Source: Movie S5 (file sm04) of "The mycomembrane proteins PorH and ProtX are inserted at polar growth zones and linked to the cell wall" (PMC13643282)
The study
The authors ask how proteins are placed in the mycomembrane, the outer membrane of the rod-shaped bacterium Corynebacterium glutamicum, and how they behave there. ProtX is one such protein.

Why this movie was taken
It is a fluorescence recovery after photobleaching (FRAP) test. Live cells (strain DB042, Ptac::protX-ALFA) make ALFA-tagged ProtX. Left panel, red: mycomembrane (MM), labelled with the fluorescent trehalose analogue 6TMR-Tre. Right panel, green: surface-exposed ProtX, labelled with Atto488 anti-ALFA nanobody. Both panels show the same cells, on an agarose pad under a confocal microscope. A small spot (about 250 nm) on the cell envelope, at a pole or side wall, is bleached with 488 and 561 nm lasers. Three examples, numbered top left, play in turn; the clock appears to restart for each, running from 0 to about 32 s, with frames every 2 s according to the methods. Whether 0 s is before or just after bleaching is not stated. Scale bar 2 µm.

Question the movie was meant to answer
After bleaching, does the signal in the bleached spot change over time, and how do the two labels compare?

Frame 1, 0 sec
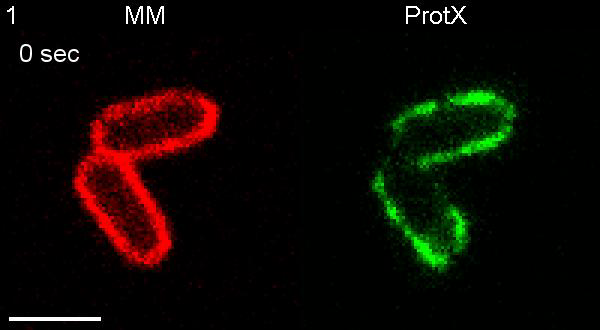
Two *Corynebacterium glutamicum* rods meet end to end in a V, probably sisters still touching after the abrupt "snapping" division typical of this group. Each cell is wrapped in a mycomembrane, an outer bilayer whose inner leaflet is largely mycolic acids bonded to arabinogalactan, itself anchored to peptidoglycan; trehalose mycolates populate the outer leaflet. In related work, these rods grow by adding envelope at their poles. Mycolyltransferases probably convert 6TMR-Tre into labelled trehalose mycolates, so this probe reports lipid, while the nanobody reports only ProtX exposed at the surface.

The lipid label follows an essentially continuous outline around both cells, including the contact, although its intensity varies. ProtX is instead patchy: strong stretches lie along side walls and around the poles away from the contact, while the touching ends and much of the lower cell's inward-facing wall carry little. Mycomembrane is therefore present where detectable ProtX is sparse. Those areas may be newer envelope, or the nanobody may reach the contact poorly.

Bleaching asks whether neighbouring molecules diffuse into a darkened spot within seconds. Short ProtX gaps interrupt the upper cell's outer wall and the lower cell's far end, but one frame cannot distinguish a bleached spot from a natural gap.

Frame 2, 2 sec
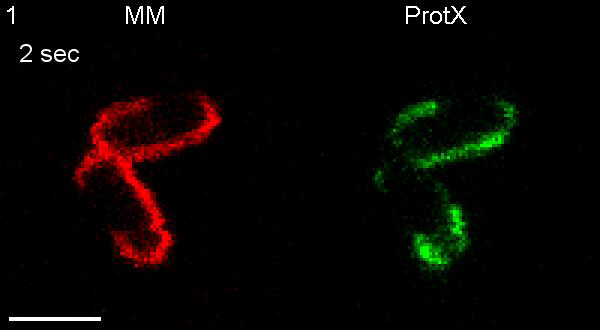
The laser has destroyed fluorophores along one side wall of each sister cell, leaving a dark stretch in both labels at the same place: the upper cell's outer wall toward its free pole, and the lower cell's outward-facing wall. Mycomembrane and ProtX are presumably still there but dark, so only molecules moving in from the unbleached envelope could relight these stretches quickly. The 0 s frame was therefore before bleaching, and the short ProtX gaps noted there were natural breaks in its patchy distribution.

Each dark stretch is about 1.3-1.6 µm long in both labels, well beyond the nominal 250 nm spot. Spread of the laser light could explain this, as could lipid or protein moving through the beam during bleaching. The cell interiors and some remaining walls have also dimmed, probably from stray bleaching, including out-of-focus envelope. ProtX still marks the flanking walls and the lower cell's far end, so labelled protein remains beside both gaps. One frame after bleaching cannot yet show whether either label is mobile.

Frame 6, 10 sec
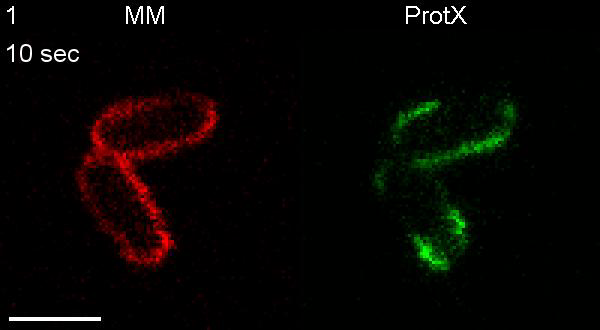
Labelled lipid is moving sideways into the bleached mycomembrane, while ProtX stays essentially where it was. By 4 s TMR-labelled lipid is already faintly entering both gaps from their edges, by 6 s it faintly bridges them, and by 10 s both outlines can be traced all round, although the gaps hold only about a third to two-fifths of their share before bleaching. The unbleached mycomembrane dims meanwhile, as expected if it supplies the lipid, although imaging probably bleaches some too. Crossing roughly 0.7 µm from each side at this pace fits diffusion of about 0.01-0.03 µm²/s; new synthesis would hardly act so fast.

ProtX keeps both gaps and its bright flanking stretches keep their positions, so a fluid lipid layer is not carrying it along. ProtX carries covalently attached mycolic acid (PMC5310785), yet that lipid-like anchor does not make it move like the free lipid. It is probably held by the underlying cell wall or in crowded protein assemblies; the monovalent nanobody should not crosslink it. Protein movement therefore probably did not widen the ProtX gaps; spreading laser light is likelier.

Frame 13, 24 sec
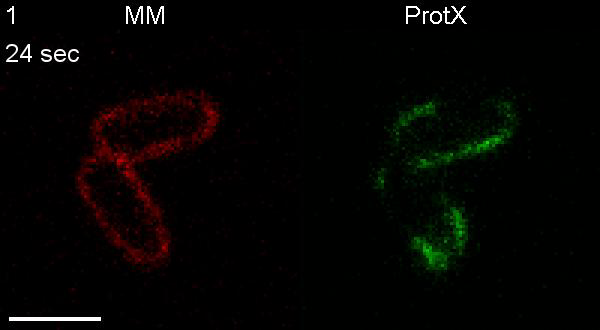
The labelled lipid is now mixing around each whole cell, though not yet evenly. The lower cell's refilled wall carried only about a third of its opposite wall's signal at 10 s; at 16-24 s it carries about two-thirds, against near equality before bleaching. For a rod of roughly 0.5 µm radius, a few hundredths of a µm²/s would even out much of the difference between the two sides in about 10 s, so slow free diffusion of trehalose mycolates still fits. Both outlines keep dimming even as this difference shrinks. Redistribution alone cannot do that, so imaging is probably bleaching the dye.

ProtX leaves both gaps open at 24 s, and the edges of its flanking stretches have not visibly spread. Shifts under about 0.2 µm in 22 s would put its diffusion near or below 0.001 µm²/s, at least tens of times slower than the lipid. Such immobility would also preserve the original patchiness: ProtX would stay where it was inserted, probably anchored to the wall or crowded, while lipid flows past it.

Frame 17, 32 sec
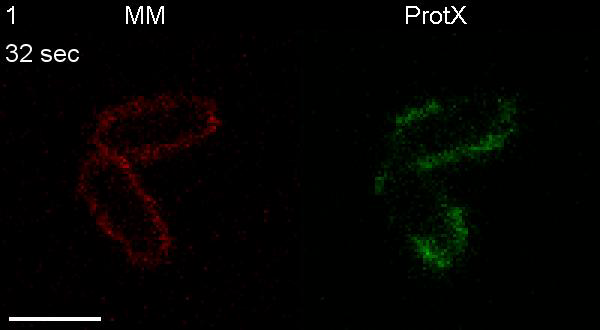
The lipid approaches its end state while ProtX holds its pattern to the end of this example. Both cells' lipid outlines stay closed across the former gaps and fade all round, as expected if imaging bleaches a pool that keeps mixing. The lower cell's inward-facing wall still looks somewhat brighter in most of these frames, the refilled wall carrying roughly 70% of its signal. Unfinished mixing could explain that, as could cell tilt or an original unevenness in lipid labelling.

ProtX dims too, yet its gaps do not fill. Most telling is the small patch left on the lower cell's outward side near its sister: it remains separate at 32 s, whereas a patch that size would disperse within seconds if ProtX moved like the lipid. This strengthens the case for immobile ProtX, but recovery alone cannot distinguish wall anchoring from crowded assemblies.

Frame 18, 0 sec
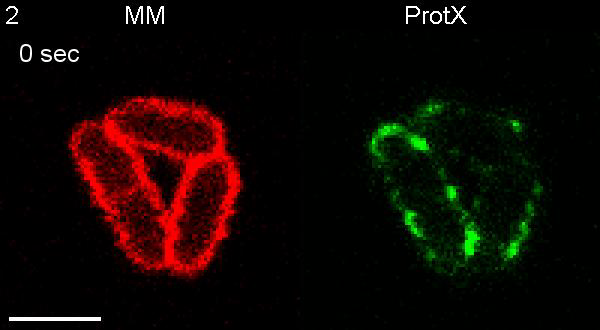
Four *C. glutamicum* cell bodies, packed in a triangle, restart the test, and their envelopes show the same mismatch: lipid everywhere, ProtX in patches. The long left side of the triangle is probably two daughters still joined, because a faint lipid-labelled cross-wall already spans it. By analogy with the first example this is before bleaching, and no gap interrupts both labels at the same place. The mycomembrane encloses each cell and looks strongest where neighbours touch, as expected when two envelopes overlap.

ProtX caps the free pole of the left pair and forms separate clusters along its sides, marks the right cell mainly on its outer wall, and is sparse on the top cell. Its abundance therefore also differs between cells, despite a shared promoter. If lipid here is as fluid as before, such clusters must be held in place or continually rebuilt.

Strong ProtX patches lie at two cell contacts, so the nanobody can reach at least some contacts, weakening my earlier access explanation. The bright polar cap likewise argues against all polar envelope lacking ProtX.

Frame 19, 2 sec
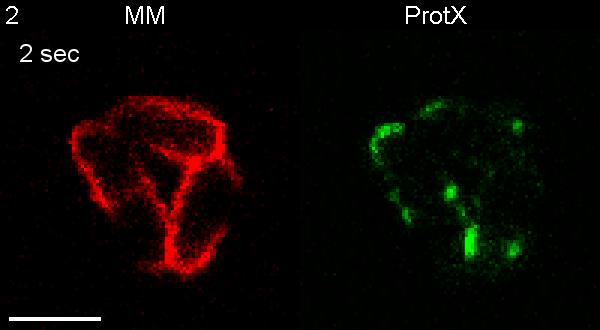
The laser has now darkened three stretches of envelope: the outer wall of the lower left daughter, the right cell's outer wall, and the contact between the upper left and top cells, where both mycomembranes went dark together. This confirms that 0 s was before bleaching. Lipid and protein were probably not removed, only their fluorophores destroyed. The lipid gaps span about 1.3-1.8 µm, and the cell interiors dim too, as expected if the beam also bleaches membrane above and below focus.

ProtX loses its bright contact patch, most of the right cell's outer-wall signal, and the lower part of the left pair's outer-wall cluster. The polar cap, the inner-wall clusters and the remaining fragments stay in place. The cut cluster is a useful test: exchange within it should relight its dark part, whereas fixed ProtX would preserve the cut. At the contact, lipid should refill each cell's wall from its own unbleached membrane unless neighbours exchange lipid.

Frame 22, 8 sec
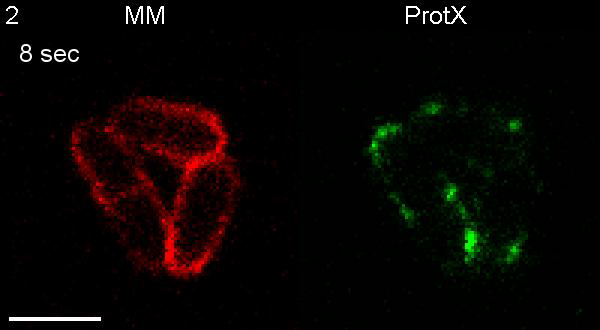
Labelled lipid is again flowing into the bleached mycomembrane. The right cell's outer wall refills from both ends, is faintly bridged by 4-6 s and is continuous by 8 s, though dim. At the contact, faint outline also returns. The lower left outer wall remains faint and incomplete.

The cross-wall between the left daughters is clearest at 4 s and meets the outer wall close to where the bleached stretch begins. It does not visibly stop the lipid: signal past it falls off smoothly from the upper daughter's wall, and the darkest point lies farther along, well beyond the cross-wall. The lower wall's faintness therefore need not mean a barrier. Against its own unbleached inner wall it has regained nearly half its earlier share by 8 s, about like the right cell, so it is probably dim because little unbleached lipid lies nearby. Tomography of this species shows a septal mycolic-acid bilayer not joined to the surrounding mycomembrane (PMC12021427), so the septum may be a separate pool inside a still shared outer layer.

ProtX stays dark at the contact and along most of the right cell's outer wall, and the cut cluster has not relit. The remaining patches keep their positions; their changes in shape are no larger than frame-to-frame noise. This supports immobile ProtX here too.

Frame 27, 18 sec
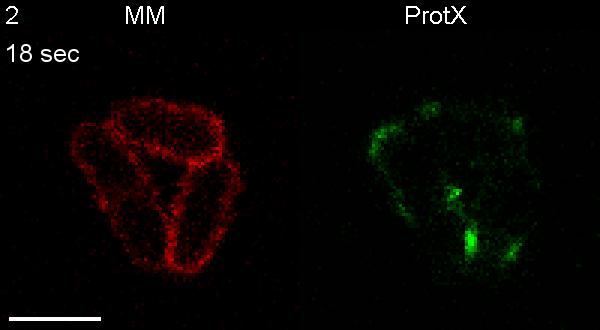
The labelled lipid has now spread through all three bleached regions. The right cell's outer wall reaches roughly 70-90% of its inner wall by 16-18 s. At the contact, outline returns by 12 s as the unbleached walls of the upper left and top cells fade, so each cell probably refilled its own side, although lipid exchange between neighbours is not excluded.

The lower left daughter closes its outer wall only faintly, by about 14-18 s, filling from both ends of the dark stretch, including the end next to its sister. Compared with its own inner wall it has regained most of its earlier share, so it is dim rather than slow. The cross-wall shows again as a curved line at 14 s and marks a septum, but lipid continues smoothly past it, which argues against a sealed outer mycomembrane between the daughters; general fading keeps this uncertain.

ProtX still leaves the contact and most of the right cell's outer wall dark. The cut cluster dims and its lower part has not relit, so ProtX exchange within it is undetectable over 18 s, whether anchoring or crowding holds it.

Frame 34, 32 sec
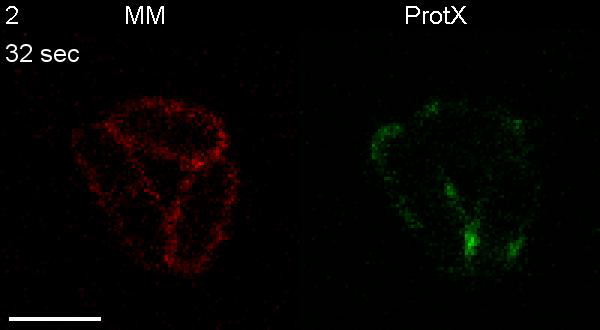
Labelled lipid has finished most of its refilling, and each cell now mostly fades as a whole, while ProtX keeps the bleached pattern to the end of this second example. The lower left daughter's outer wall is continuous at 20-22 s, but by 32 s it is too faint to trace reliably. Because the whole lipid outline dims, this is probably imaging bleaching rather than lipid leaving that wall.

The cross-wall is still there at 24-30 s, so it is a lasting structure between two left daughters, probably septal mycomembrane. Lipid along their shared outer wall still shows no break where it meets that wall. The top and right cells stay brighter than the left pair despite touching them, so lipid probably mixes within a cell much faster than between neighbours.

ProtX remains dark at the contact and along most of the right cell's outer wall. Its surviving clusters dim but keep their places, and the cut cluster never regains its lower part: a second set of cells showing ProtX immobile in a fluid mycomembrane.

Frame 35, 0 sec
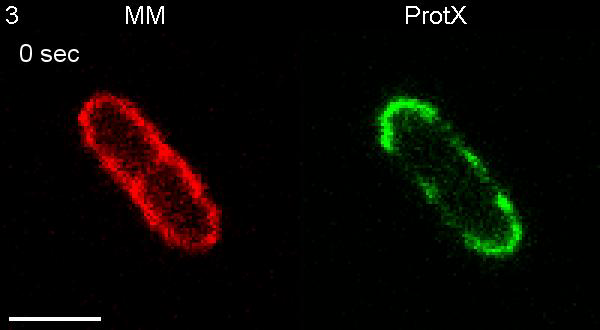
The third test starts with a single *C. glutamicum* rod about 4 µm long, and ProtX is concentrated over both poles while labelled lipid encloses the whole cell. By analogy with the earlier examples this is before bleaching, and no gap interrupts both labels together.

ProtX covers each pole as an almost continuous cap, with weaker fragments along the side walls near midcell and sparse stretches between. If these rods add envelope at their poles and ProtX cannot diffuse, the caps may mark where it was inserted during recent growth. That fits poorly with my first suggestion that ProtX-poor areas are simply newer envelope, though division-derived poles could still lack it.

Lipid label is stronger on both walls near midcell and reaches slightly inward, with only faint signal across. The cell may be preparing to divide; other work on this species shows septal mycomembrane assembling before snapping. ProtX shows no matching line across the cell.

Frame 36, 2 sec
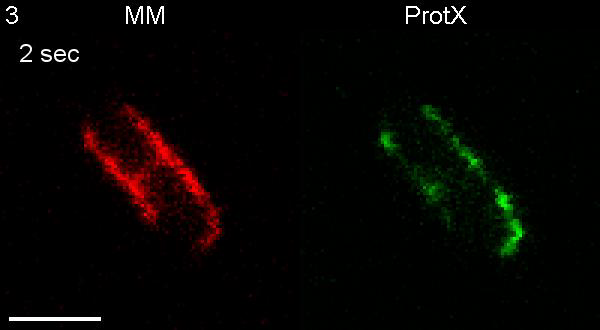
The laser has now darkened polar envelope, so this example asks whether ProtX is as fixed in its dense polar caps as it was along side walls. Both labels vanish together over the tip of the upper pole, along about 1.7-1.9 µm, and along about 1.3 µm of one flank of the lower pole, which confirms that 0 s was before bleaching. The lipid and protein are probably still there, only dark.

The upper ProtX cap is reduced to two fragments at its shoulders, and the lower cap is cut, leaving one half bright; the weaker midcell fragments keep their places. If ProtX circulates within a cap, these remnants should relight the dark parts. Polar growth should not confuse the result: a cell doubling in about an hour or more would add only some tens of nanometres in 30 s.

Labelled lipid remains along both side walls, so each end has a nearby supply. If the outer mycomembrane is already split at midcell, each half must refill from its own wall.

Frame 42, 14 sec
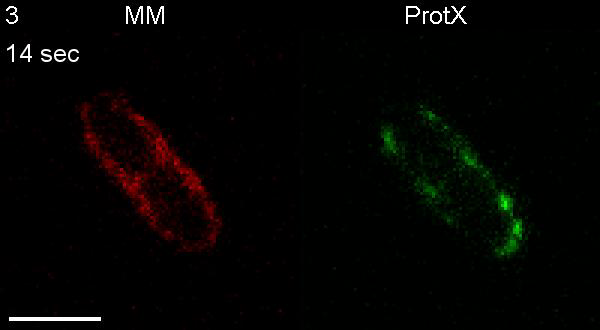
Labelled lipid is flowing around both poles, even through envelope where ProtX was dense before bleaching, while ProtX itself stays put. Lipid edges into the upper tip by 4 s, faintly bridges it by 6 s and outlines it by 10 s. The lower flank fills more slowly, nearly closing at 12 s and closing faintly by 14 s. This timing fits the diffusion seen along side walls, so the pole is no obvious barrier. Dark ProtX is presumably still there, so even a dense cap must leave paths for lipid; a sealed protein sheet is unlikely.

ProtX leaves the upper tip and lower flank dark. The shoulder fragments and surviving half-cap keep their places, with only noise-sized shape changes, so exchange within a cap is undetectable over about 12 s.

Midcell lipid remains bright, mostly because lipid has not yet evened out toward the two bleached ends: the tip carries under a third of the midcell signal, against four-fifths before bleaching. A faint lipid band also crosses the cell between the inward projections through this interval, which fits a septum under construction, although whether the halves are separate remains unclear.

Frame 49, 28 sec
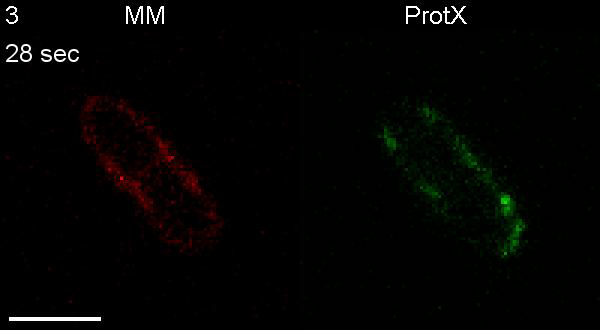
Labelled lipid is still spreading around the cell: the mycomembrane at the bleached upper tip has come up to roughly three-quarters of its neighbouring walls, and the lower flank, only faintly closed at 14 s, stays traceable though patchy from 16-20 s. The entire lipid outline then dims, so imaging is probably bleaching the dye faster than any remaining recovery can show.

Midcell walls still stand out at 28 s, the tip reaching less than half their signal. At the rate that best fits this cell, about 0.025 µm²/s, a pole-to-midcell difference in a 4 µm rod would take roughly 20 s to fall to a third, so unfinished mixing explains much of this. Midcell was also brighter before bleaching, and a faint band of lipid keeps crossing the cell there, so septal mycomembrane probably adds to it.

ProtX leaves the upper tip and lower flank essentially dark. The shoulder fragments and half-cap dim in place without spreading, so ProtX in the polar caps appears as immobile as along side walls, even while lipid mixes around it.

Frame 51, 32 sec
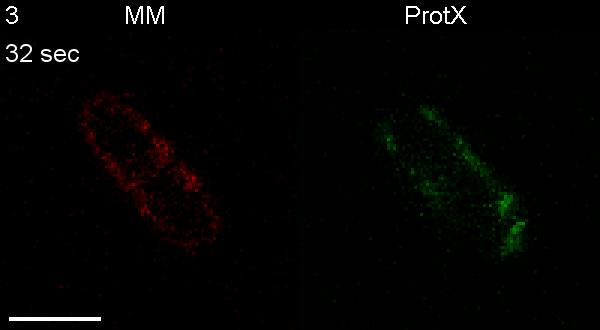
This third cell ends with lipid still evening out around the rod, while ProtX keeps its cut polar caps. The mycomembrane can be followed around the bleached upper tip at 30-32 s, though it is faint and grainy and carries only about half the midcell signal. Diffusion at the rate seen here would still leave it at roughly 0.5-0.6, against 0.8 before bleaching, so the bright midcell is mainly a remaining gradient. The label that projects inward there and continues as a faint band across the cell is better explained by a forming septum; tomography of this species shows a septal bilayer not joined to the surrounding mycomembrane (PMC12021427).

ProtX leaves the upper tip and lower flank dark, and its shoulder fragments and half-cap hold their places; the break in the half-cap at 32 s is within frame-to-frame flicker.

Across all three examples, fluid lipid therefore flows past essentially immobile surface-exposed ProtX, at poles and side walls alike. Its pattern probably records where it was inserted and how the wall grew afterward. Thirty seconds cannot exclude slower movement, or separate wall anchoring from crowding.

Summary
The mycomembrane of *C. glutamicum* behaves as a fluid lipid layer in which surface-exposed ProtX is essentially fixed. Before bleaching (0 s), labelled lipid encloses every cell, while ProtX forms side-wall patches and polar caps. By 2 s the laser has darkened both labels together over stretches of roughly 1.3-1.9 µm. In example 1, unbleached lipid bridges both gaps by 6-10 s. In example 2, the right cell's wall is continuous by 8 s, the contact outline returns by 12 s, and the lower left wall closes only faintly by 14-18 s. In example 3, lipid outlines the upper pole by 10 s and the lower flank by 14 s, and is still evening out at 32 s. ProtX leaves its gaps dark and its remnants in place to 32 s. Both labels fade, probably from imaging. Lipid diffusion is about 0.01-0.05 µm²/s; ProtX is at least tens of times slower, although it carries a covalent mycolate (PMC5310785), perhaps held by the wall or by crowding.

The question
Yes: the lipid signal returns and the ProtX signal does not. The movie answers this clearly by eye, in all three examples and at both poles and side walls. The strongest evidence is 2 s against 6-10 s in example 1, 2 s against 8-18 s in example 2, and 2 s against 10-14 s in example 3; the 32 s frames show ProtX gaps persisting. In the bleached stretches lipid regains roughly half to four-fifths of its earlier share relative to unbleached wall, whereas ProtX mostly stays near a tenth or below. In another movie of this study (Movie S3), labelled peptidoglycan stays dark while the lipid beside it returns, as expected for a fixed wall under a fluid membrane. Exact rates and recovered fractions remain uncertain, because both labels fade, late lipid is grainy, and the brightest walls are clipped at 0 s. A small mobile ProtX fraction or movement over minutes remains possible, and the cause of immobility is not tested.

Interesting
1. A septum need not split the outer lipid layer. In example 2 a lasting lipid-labelled cross-wall divides the left pair, yet lipid refills the bleached wall smoothly past it; that wall is dim, not clearly slower than others. Tomography shows the septal bilayer unconnected to the surrounding mycomembrane (PMC12021427), so the septum may be its own pool within a shared outer layer. Confidence: low to moderate. Test: bleach the septum alone, and one entire half, in cells at staged division, and follow lipid exchange.

2. Dense ProtX caps let lipid through. Lipid refills the upper pole in example 3 at roughly side-wall speed, so a cap probably contains gaps or leaves some lipid free. Confidence: moderate for passage, low for arrangement. Test: compare corrected recovery with and without ProtX, and image caps by super-resolution microscopy.

3. ProtX patches may record insertion history. Their amount and position differ between cells, and touching ends in example 1 lack ProtX although contacts in example 2 carry it. In other movies of this study, newly exposed ProtX is brightest at poles and division contacts (Movie S2), and prelabelled ProtX largely stays on old side wall as unlabelled poles grow out over hours (Movie S6). Nanobody access or uneven expression could contribute. Confidence: high for patchiness, moderate for cause. Test: pulse-label ProtX with two nanobody colours during growth, alongside a cell-wall label.

